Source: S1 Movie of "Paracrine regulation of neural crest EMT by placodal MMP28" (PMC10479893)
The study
The authors ask whether MMP28, a secreted matrix metalloproteinase expressed in the cranial placodes next to the cephalic neural crest, has a role in neural crest epithelial–mesenchymal transition and migration in Xenopus laevis. They lower its production with morpholinos injected into early embryos.

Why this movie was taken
It is an ex vivo dispersion assay. Neural crest was dissected from stage 18 embryos, cut into small pieces and plated on fibronectin; filming starts about 1 h after plating. Left column: two explants from embryos injected with control morpholino (CMO). Middle and right columns: four explants from embryos injected with MMP28-MOatg, which blocks MMP28 translation. The images are greyscale, apparently transmitted light, with no fluorescent marker. 10× objective; no scale bar in the frames. The caption gives one image every 3 min and 7.5 h in total, but the file has 75 frames, which would fit one every 6 min; the true interval is unsure.

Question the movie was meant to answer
How do neural crest explants behave on fibronectin over time with control or MMP28 morpholino, and does their spreading differ?

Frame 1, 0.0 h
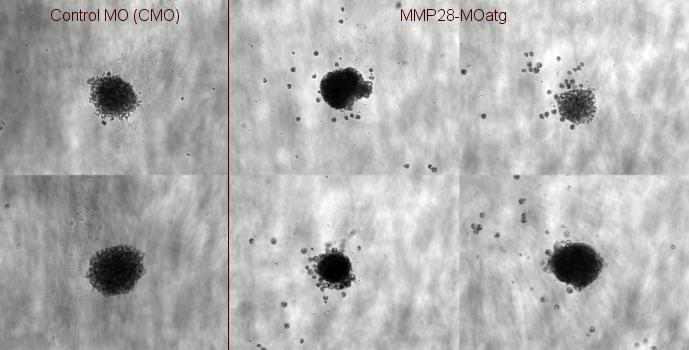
Each explant is a piece of cephalic neural crest, a cluster of yolk-rich cells held together by cadherins and now resting on fibronectin. In work on Xenopus crest generally, cells at the border bind fibronectin through integrins, mainly α5β1 (PMC4920151), and extend Rac-driven lamellipodia. As N-cadherin replaces E-cadherin, contact inhibition of locomotion points protrusions away from neighbours (PMC4552721), so the cluster flattens into a sheet and then breaks up into single cells. The assay asks whether crest from MMP28-depleted embryos can still do this. Because the placodes are left behind, any difference reflects the state the crest had reached before dissection, plus whatever it can still do alone.

About an hour after plating, all six explants are still compact, and five are so thick with overlapping, yolky cells that they block most of the light. The two control explants already have a ragged rim of distinguishable cells, probably the first to grip the substrate. Three of the four morphant explants are darker and smoother-edged, suggesting tighter rounding and less attachment; the fourth is smaller and loose enough for single cells to show through. The scattered cells around the morphants are round, without visible protrusions, so they were more likely shed during dissection, or are poorly adherent or dying, than dispersed by migration. Starting size and thickness also vary between explants.

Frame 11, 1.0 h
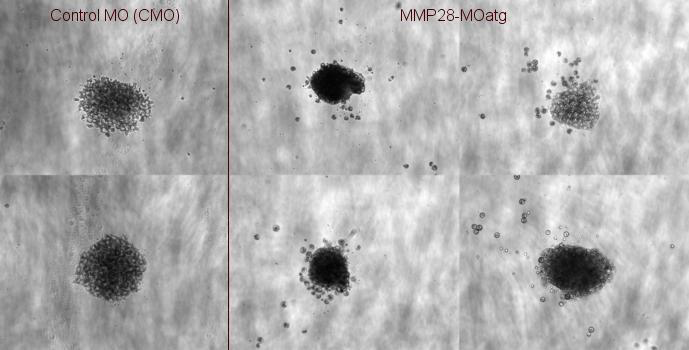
The control crest is now trading its piled-up shape for contact with fibronectin. Both control explants widen steadily, by roughly 40-65% in area, and thin enough for individual cells to show through, the upper one faster, with small gaps opening among its rim cells by the end. Growth could hardly do this within the hour; more likely, border cells pull outward on integrin adhesions while cells from the upper layers move down onto the substrate. Cohesion still holds, as almost no cells have left.

The morphant crest responds unevenly, but most of it does spread. The small explant widens by at least a third and thins until its cells show clearly, close to what the lower control does. The large one lengthens markedly while remaining dark, so darkness alone was a poor guide to attachment: it also reflects thickness. The lower middle explant widens less and stays opaque, and the upper middle one mainly changes shape. MMP28 loss therefore has not abolished adhesion or movement. Most loose round cells stay put, supporting shedding rather than migration. One beside the upper middle explant is an exception: from about 0.3 h it elongates and crawls about three cell diameters away, so at least one cell here can polarise alone.

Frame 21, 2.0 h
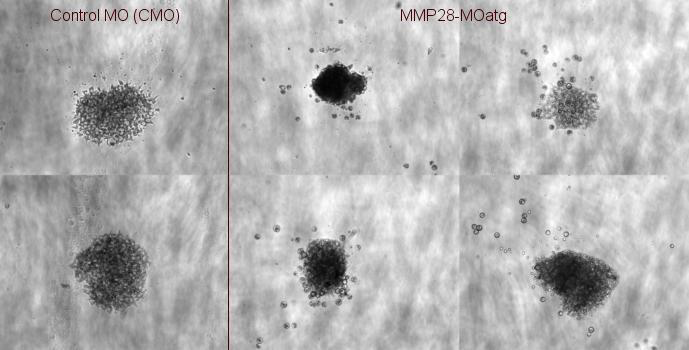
The crest clusters are spreading as cohesive groups, with traction that is strong on some sides and weak on others. The upper control explant loosens and widens until small gaps separate its cells, then abruptly draws its upper border back in at about 1.8 h, losing about a tenth of its area, and packs more densely. Such a reversal suggests that border cells pull outward while cell-cell adhesion and cortical tension pull back, so the cluster has not yet committed to scattering. The lower control enlarges more gradually, mainly on one side, where a pointed tip draws back and leaves a single cell behind at about 1.5 h.

The morphants still diverge. The large explant pushes out a broad lobe from its lower border and thins there, becoming wedge-shaped, so its cells clearly generate traction. The lower middle explant keeps enlarging and begins to let individual cells show through, and the small one changes little. The upper middle mass stays opaque and barely grows, yet spindle-shaped cells stretch out at its border from about 1.4 h and stand free by 1.9 h, while the cell that left earlier crawls about one explant width away. Depleted cells can therefore crawl off singly while the mass behind them fails to flatten. Within this sample, MMP28 depletion probably slows cluster spreading in some explants, but start-size and thickness differences could contribute.

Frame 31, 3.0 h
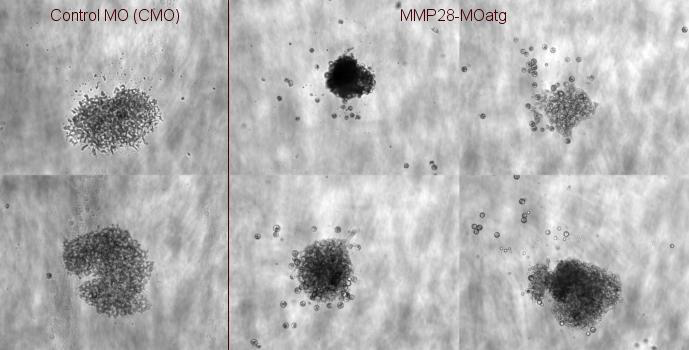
The control crest now begins to break its own cohesion. In the upper explant the earlier retraction proves temporary: it widens again, and its rim cells elongate and point outward with gaps between them, as expected if contact inhibition turns protrusions away from neighbours. The lower explant opens a deep cleft late in the hour and becomes C-shaped. Most likely, groups crawling in different directions pulled apart weakening junctions rather than cells dying, since no debris appears there. The single cell beside it stretches into a spindle at about 2.2-2.5 h, then rounds up.

The morphants spread but their clusters stay more cohesive. The lower middle explant keeps thinning, the small one becomes angular, as if anchored at its corners, and the large one broadens while a side lobe narrows to a neck, so tissue can separate here too. The upper middle explant shifts sideways but remains a rounded, opaque mass, implying weak anchorage or strong cohesion. The spindle-shaped cells outside it stay motile: some return to touch its border, others change shape and wander, and the farthest keeps crawling. Individual motility and cluster dispersal are therefore separable in this explant.

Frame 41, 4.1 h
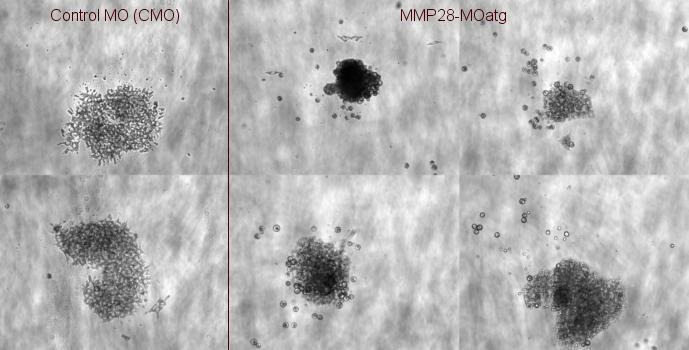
The control crest now sheds motile groups and opens gaps within its sheets. In the upper control explant, gaps open inside the cluster as well as at its rim, and late in the hour a group starts to peel away from its lower side. In the lower one the two arms stay joined, but a small group breaks from the outer edge by about 3.4 h, becomes star-shaped and moves off a little, and another cell leaves the lower end soon after. The group's protrusions suggest active crawling as junctions weaken.

The morphant explants mostly deform without scattering. The small one loses a corner at about 3.3 h, which stays put while the main body shrinks back, as expected if an anchored sheet under tension tore. The large one advances its lower border and thins, but its necked lobe remains attached. The upper middle one keeps an opaque core and grows a knob, with rounded cells showing along the opposite border, while the spindle-shaped cells nearby keep changing shape and position. If these are morphant crest, MMP28 depletion leaves some able to polarise, and the stronger limitation is probably in cluster spreading or dissociation.

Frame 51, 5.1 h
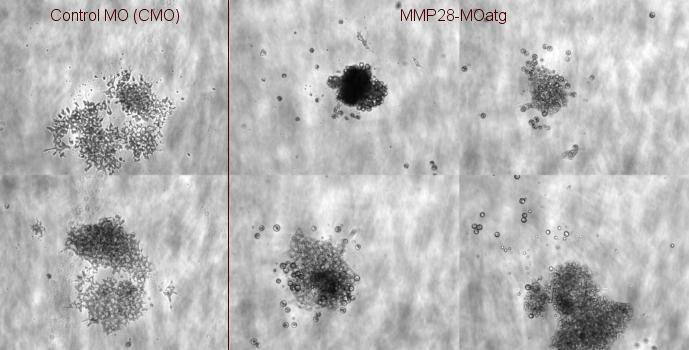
The control crest is now dissociating from within. In the upper explant, the gap near the centre widens from about 4.2 h until the sheet becomes a ring, which then splits into loosely bridged groups with spindle-shaped, outward-pointing rim cells. Outward traction probably exceeds what the remaining junctions can hold; cell death is less likely, since no debris fills the gap. One dense knot persists, so dissociation is uneven. In the lower explant, a second hole opens between the arms at about 4.2 h, leaving narrow bridges, and the tip of the upper arm detaches abruptly by 4.3 h as a small group that stays nearby, changing shape. The lower arm loosens while the upper arm stays packed.

The morphants spread, deform or travel with little scattering. The lower middle explant thins on one side around a shrinking dark core, and the large one moves partly out of view as its lobes become more sharply separated, so collective traction persists. The small explant's main body now shifts steadily away from its torn-off corner, while the corner elongates and drifts the other way, so both pieces probably crawl. The upper middle explant keeps its opaque core, but rounded cells spread out as a looser lobe on one side, still pointing to limited dissociation rather than lost motility.

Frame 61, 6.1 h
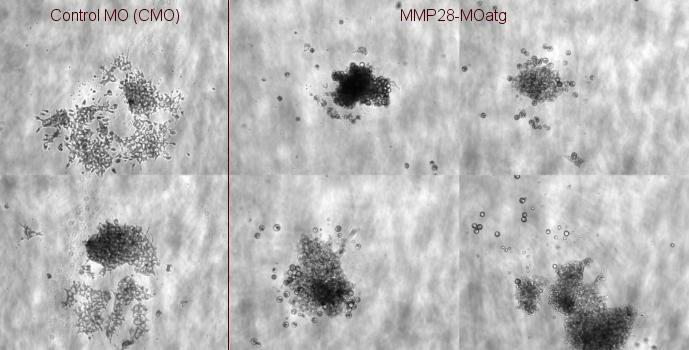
The control crest now passes from cluster fragmentation toward scattering. In the upper explant, elongated cells separate from the outer rim and the remaining groups thin into loose, bridged networks, suggesting that cell-substrate traction and repulsion outweigh cohesion. In the lower explant, the bridge between the arms gives way around 5.4-5.6 h, and the lower arm then splits into two groups. The upper arm draws in and darkens instead, probably because contractile tension is no longer opposed by that anchorage. The small group beside it crawls farther away with long protrusions, while the group on the other side breaks into smaller pieces.

The morphants remodel mainly as groups. The small explant flattens again at about 5.3-5.7 h, then contracts into a rounder cluster while still shifting away from its lost corner, so spreading and rounding alternate as it moves. The lower middle one narrows at its thin side. The upper middle one becomes lobed around an opaque core, with its looser side lobe of rounded cells still enlarging. The large explant's side lobe is now clearly separate, and its central lobe becomes angular and thinner. MMP28-depleted crest can therefore fragment, but few single cells visibly escape.

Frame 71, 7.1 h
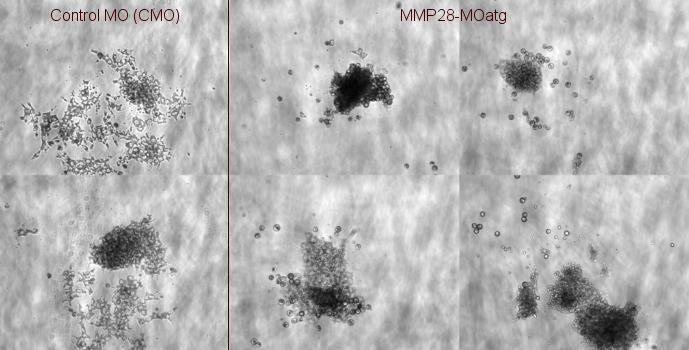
The control crest now scatters as small groups and single cells, though still unevenly. In the upper explant, the ring's bridged networks break up: a lower group separates around 6.6-6.8 h, and the cells between become short chains or isolated, elongated cells. Repeated junction loss with continued crawling fits a late epithelial-mesenchymal transition. Its dense knot persists but thins from about 6.5 h. In the lower explant, the detached groups thin into open networks, while the upper arm stays packed, draws in its pointed end and shifts slightly away from it. The small outlying group keeps remodelling its protrusions but travels little.

The morphants mostly contract, reshape or move as wholes. The small explant becomes smaller and darker as it travels on, with a pointed corner on its leading side and a trail of rounded cells behind, and the large one's central lobe pulls in its angular corner, leaving a few elongated cells behind, while its main mass rounds up. Cohesion and contractility probably still outweigh spreading there. The lower middle explant, by contrast, keeps a thin sheet beside a dense band whose ends fray into rounded cells. The upper middle one keeps its opaque core and loose side lobe, with small motile groups beside it.

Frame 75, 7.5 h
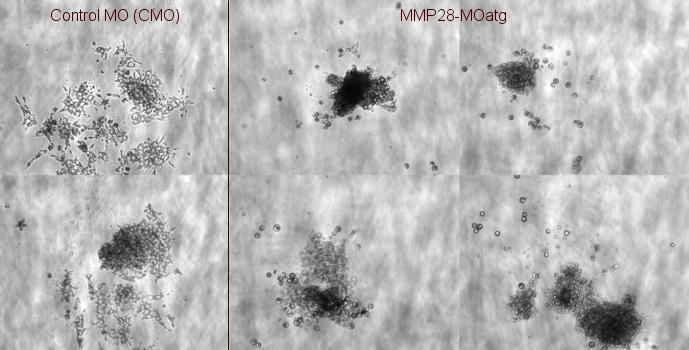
The control crest ends the movie still dissociating, though its densest remnants loosen only slowly. In the upper explant, the bridge from the middle cells to the lower group stretches, then parts by about 7.4 h, while elongated cells on the far side stand apart. The persistent knot, already thinned, lets individual cells show but still holds together. In the lower explant, the packed arm loosens along its outer side, where single cells become visible, and its dark core shrinks by about 15%, so its earlier contraction was not a final state. Its opposite end extends a thin spike at 7.3-7.4 h that retracts by 7.5 h, probably a failed adhesion. The small outlying group compacts.

The morphants still probe the substrate: the upper middle mass extends a thin, angular fringe, the small explant keeps a pointed corner, and the large one's separated lobe shortens and loosens. Their cores nevertheless stay cohesive. Across these six explants, MMP28 depletion accompanies reduced spreading and scattering but not loss of adhesion or motility, consistent with incomplete epithelial-mesenchymal transition. Cadherin or integrin changes remain untested here, and starting thickness could contribute.

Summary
Cephalic neural crest disperses when integrin traction on fibronectin and contact-driven repulsion overcome cadherin cohesion; that balance is known from other work (PMC4552721). At 0.0 h, about 1 h after plating, all six explants are compact. By 2.0 h both control explants have flattened enough to show individual cells. Cohesion then fails from inside as well as at the rim: the lower control is C-shaped by 3.0 h, and the upper one opens gaps by about 4 h, becomes a ring and is in loosely bridged groups by 5.1 h. By 7.5 h chains, small groups and elongated single cells surround the upper control's remaining dense cluster, while the lower one keeps a packed arm beside open networks. The control footprints have grown about three- to three-and-a-half-fold.

The morphant crest attaches and deforms but mostly stays in masses. One explant keeps an opaque core and grows only about 1.4-fold, one spreads a thin sheet around a dense core, the small one spreads early, then tears, contracts and travels, and the largest separates into lobes; the second and last roughly double. Times come from frame numbers and could be off if the interval is wrong.

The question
The movie answers partly. Both control explants spread, fragment and scatter, although unevenly. The four morphant explants spread less completely or later and release few cells, yet they still exert traction, and some divide into cohesive lumps. The contrast is clearest at 4.1, 6.1 and 7.5 h; at 0.0-2.0 h three of the four morphants also spread, and differences in size and thickness confuse the comparison. So spreading and especially dissociation differ, in the direction expected if MMP28 supports epithelial-mesenchymal transition. Two controls and unequal starting explants prevent firm attribution from this movie alone. A companion movie of the same study helps: explants given the same morpholino plus MMP28 mRNA scatter, while those given the morpholino alone keep dense cores. No marker shows which adhesion step fails.

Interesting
First, control sheets rupture internally (about 3-5 h). Outward-crawling borders may tear weakened junctions in the middle; in migratory Xenopus crest, traction is concentrated at the cluster edge and added E-cadherin lowers it there (PMC4552721). Uneven fibronectin or early thickness could also matter. I am moderately confident. Traction-force microscopy with tagged cadherin, or laser cuts that release tension, would test this.

Second, the small morphant explant loses a corner at about 3.3 h, then travels more than its own diameter (mostly 4.1-7.1 h), alternately flattening and rounding. Most of the movement comes well after the tear and continues for hours, so crawling as a cluster fits better than simple recoil, while contractility and cohesion may prevent dispersal. The displacement is clear; its cause is less certain. Tracking nuclei, imaging protrusions and mildly inhibiting myosin II would separate these.

Third, spindle-shaped cells crawl off beside the opaque upper middle morphant, one from about 0.3 h and others by 1.9 h, suggesting that individual motility can survive when cluster dissociation is poor. There is a parallel: added E-cadherin blocks dispersion of Xenopus crest without changing single-cell motility (PMC4552721). The crawling cells might instead have received little morpholino or be another cell type. My confidence is low to moderate. A co-injected lineage tracer with Sox10 or Twist staining, and plating dissociated single cells, would decide.

